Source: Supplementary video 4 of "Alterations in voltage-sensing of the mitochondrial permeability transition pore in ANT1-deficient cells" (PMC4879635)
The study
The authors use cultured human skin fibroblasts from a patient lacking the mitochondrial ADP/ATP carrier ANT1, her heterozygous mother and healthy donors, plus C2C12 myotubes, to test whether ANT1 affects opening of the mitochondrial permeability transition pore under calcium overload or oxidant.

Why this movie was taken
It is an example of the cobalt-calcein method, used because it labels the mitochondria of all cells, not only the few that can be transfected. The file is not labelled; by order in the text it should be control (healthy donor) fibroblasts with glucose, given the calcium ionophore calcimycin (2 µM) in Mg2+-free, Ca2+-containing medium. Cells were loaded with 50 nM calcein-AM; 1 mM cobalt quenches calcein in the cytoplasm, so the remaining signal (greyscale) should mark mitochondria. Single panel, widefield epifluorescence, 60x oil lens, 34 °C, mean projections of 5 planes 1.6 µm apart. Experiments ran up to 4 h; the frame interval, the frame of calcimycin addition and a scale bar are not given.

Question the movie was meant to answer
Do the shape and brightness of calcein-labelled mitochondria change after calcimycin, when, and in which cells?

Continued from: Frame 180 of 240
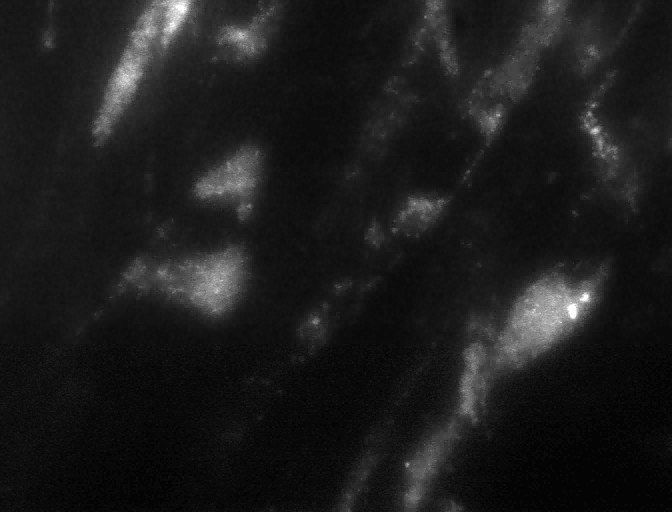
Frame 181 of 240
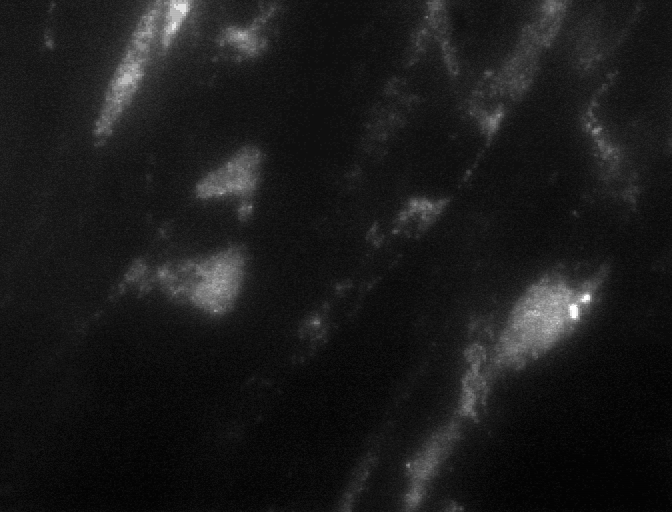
The fibroblasts' mitochondria still retain calcein, and nothing in this single interval indicates sustained pore opening. In the slender cell, the smooth column resolves again into strands and a small loop at its upper end. Its mitochondria had therefore neither fused nor swollen irreversibly, which supports blur as the cause of the earlier smoothing. Some of these mitochondria may still be elongated, although aligned grains could look the same.

The right-hand chain loses brightness in its strongest beads, the upper-right spot fades into haze, and nearly every cell dims, by about 5 to 16%. This is the same combination as the step at frame 120: the slender cell sharpens while the right-hand cells soften. A refocus that favours one depth over another explains it better than permeabilisation, although a refresh of the compressed image adds to the change in texture. A small calcein loss remains possible if the chain stays dim.

The upper-left pair separates along a clear dark gap, further supporting two neighbouring cells rather than a newly divided mass. The large cell's two compact bodies stay saturated in place, and no cell shortens.

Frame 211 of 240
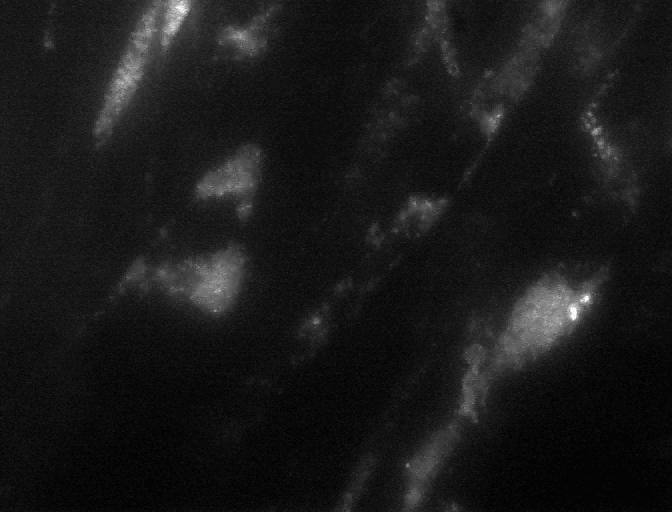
The fibroblasts' mitochondria lose only a little more signal, about a tenth, and again evenly, so sustained, high-conductance pore opening remains unsupported. The right-hand chain settles a question from the last note: its beads fade, return, fade and return again in the same places, ending crisp and bright. Those mitochondria had not lost their dye, and focus probably governs how well they show.

The large cell's interior, no longer saturated apart from its two compact bodies, can now report a loss, yet it dims only slightly. The compact bodies also lose some of their saturated area, and the upper-left pair and lower-left core fade modestly. Slow bleaching, residual cobalt quenching or slow cobalt entry fits this shared decline, though a slow matrix leak could contribute.

Grains in the small central cell and thin process look softer, and the slender cell's strands smoother around a persistent loop. These cells show no abrupt loss, so blur is likelier than swelling. Mitochondrial masses hold their outlines, with no renewed shortening.

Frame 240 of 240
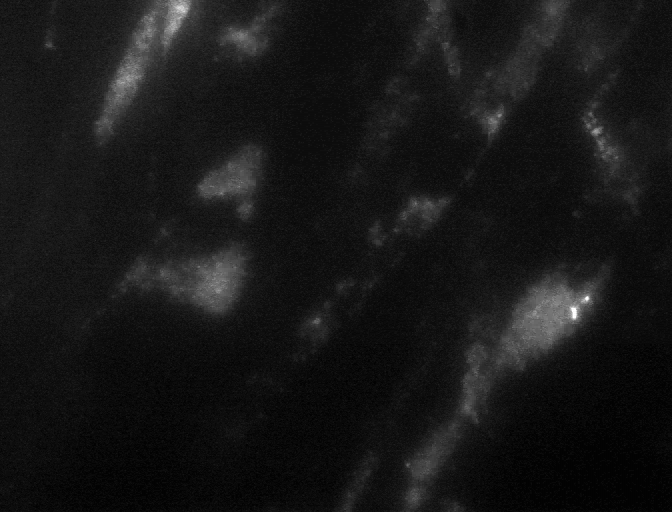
The fibroblasts end the movie without a sudden, cell-wide loss of calcein. Nearly all the cells dim a little further, by about a tenth, and the large cell's two compact bodies shrink in saturated area but stay in place. The right-hand chain fades and recovers again, so its mitochondria still hold dye. The faint line of grains along the thin process above the small central cell comes and goes as it nears the background, and is weakest at the end; fading and focus explain that as well as calcein loss. No cell shortens, and swelling is not resolved.

Remaining signal is not the same as retained matrix calcein. The smooth glow of the large, triangular and lower-left cells could include unquenched cytosolic dye or out-of-focus mitochondria, and pores opening asynchronously among many mitochondria could look like slow fading. Synchronous, sustained opening is therefore unsupported. The even decline in cell after cell favours bleaching or cobalt entry, which calcimycin itself can carry into mitochondria in other cells (PMC5487341), but gradual partial permeabilisation cannot be separated from them without untreated cells and a known calcimycin time.

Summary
Fibroblast mitochondria trap calcein behind a closed inner membrane, while cobalt quenches cytosolic dye. Ca2+ entering through calcimycin should load the matrix; a sustained pore opening would release calcein or admit cobalt. At frame 1, bright grains fill cell bodies and line thin processes. Mitochondrial masses then shorten at different times: by frame 17 the lower-left cell's is about 30% shorter, the triangular cell's about 20% and the slender cell's about 15%, consistent with contraction, adhesion recoil or inward transport. Part of this is a jump at frame 17, where the recording may have paused. Afterwards the triangular and lower-left cells keep drawing together, ever more slowly.

Calcein signal falls throughout, to about a quarter to two-fifths of its frame 18 level in every cell, with one-interval drops at frames 17, 42, 78, 120 and 181. The last four look like refocusing: the slender cell sharpens as nearly all cells dim, and at frames 42, 120 and 181 the right-hand beads soften at the same time. Bleaching, continuing quenching, cobalt entry and partial calcein loss may all contribute to the slow decline.

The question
The movie answers it partly. Brightness falls in all cells, gradually and to a similar extent, after a larger step at frame 17 (compare frames 1, 18, 77, 120 and 240). After frame 18 grains fade in proportion to the glow around them, with little lasting change in grain contrast, so mitochondria are not seen to lose dye one by one. Mitochondrial masses become more compact, mostly by frame 17, and the lower-left cell goes on rounding until about frame 120. Swelling or fragmentation of single mitochondria is not resolved; many already look granular at frame 1. In other movies of this study, single labelled cells show threads turning into bright spheres, in one within two frames; nothing like that appears here, though an earlier change could have been missed. Saturation hides early losses in the brightest cells. Timing relative to calcimycin, and any cause through the pore, cannot be established without the addition frame, an untreated control and pore inhibition.

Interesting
First, mitochondrial masses shorten in several cells at different times, and the gap between the triangular and lower-left cells more than halves by the end. Ca2+-activated myosin could be contracting the cells, or adhesions could be failing in Mg2+-free medium. I am sure of the compaction, unsure of its cause. A membrane label, blebbistatin and Mg2+-free medium without ionophore would separate these.

Second, the loss is remarkably even across cells that began with very different brightness. In cardiomyocytes, calcimycin dimmed calcein in all cells together, independently of cyclophilin D, apparently by carrying cobalt into mitochondria (PMC5487341). The same could happen here, or the dye could simply bleach. My confidence in either is moderate at best. Untreated cells under the same light, cyclosporin A, and calcimycin without cobalt would test this.

Third, two compact bodies in the large cell stay saturated from frame 120 to the end, although their saturated area shrinks by more than four-fifths; one already bulged from the saturated outline by frame 62. Lysosomes or other vesicles sheltering calcein from cobalt could explain them, so not every surviving point need be a mitochondrion. I am sure they persist, unsure what they are. LysoTracker and a matrix-targeted protein would identify them.

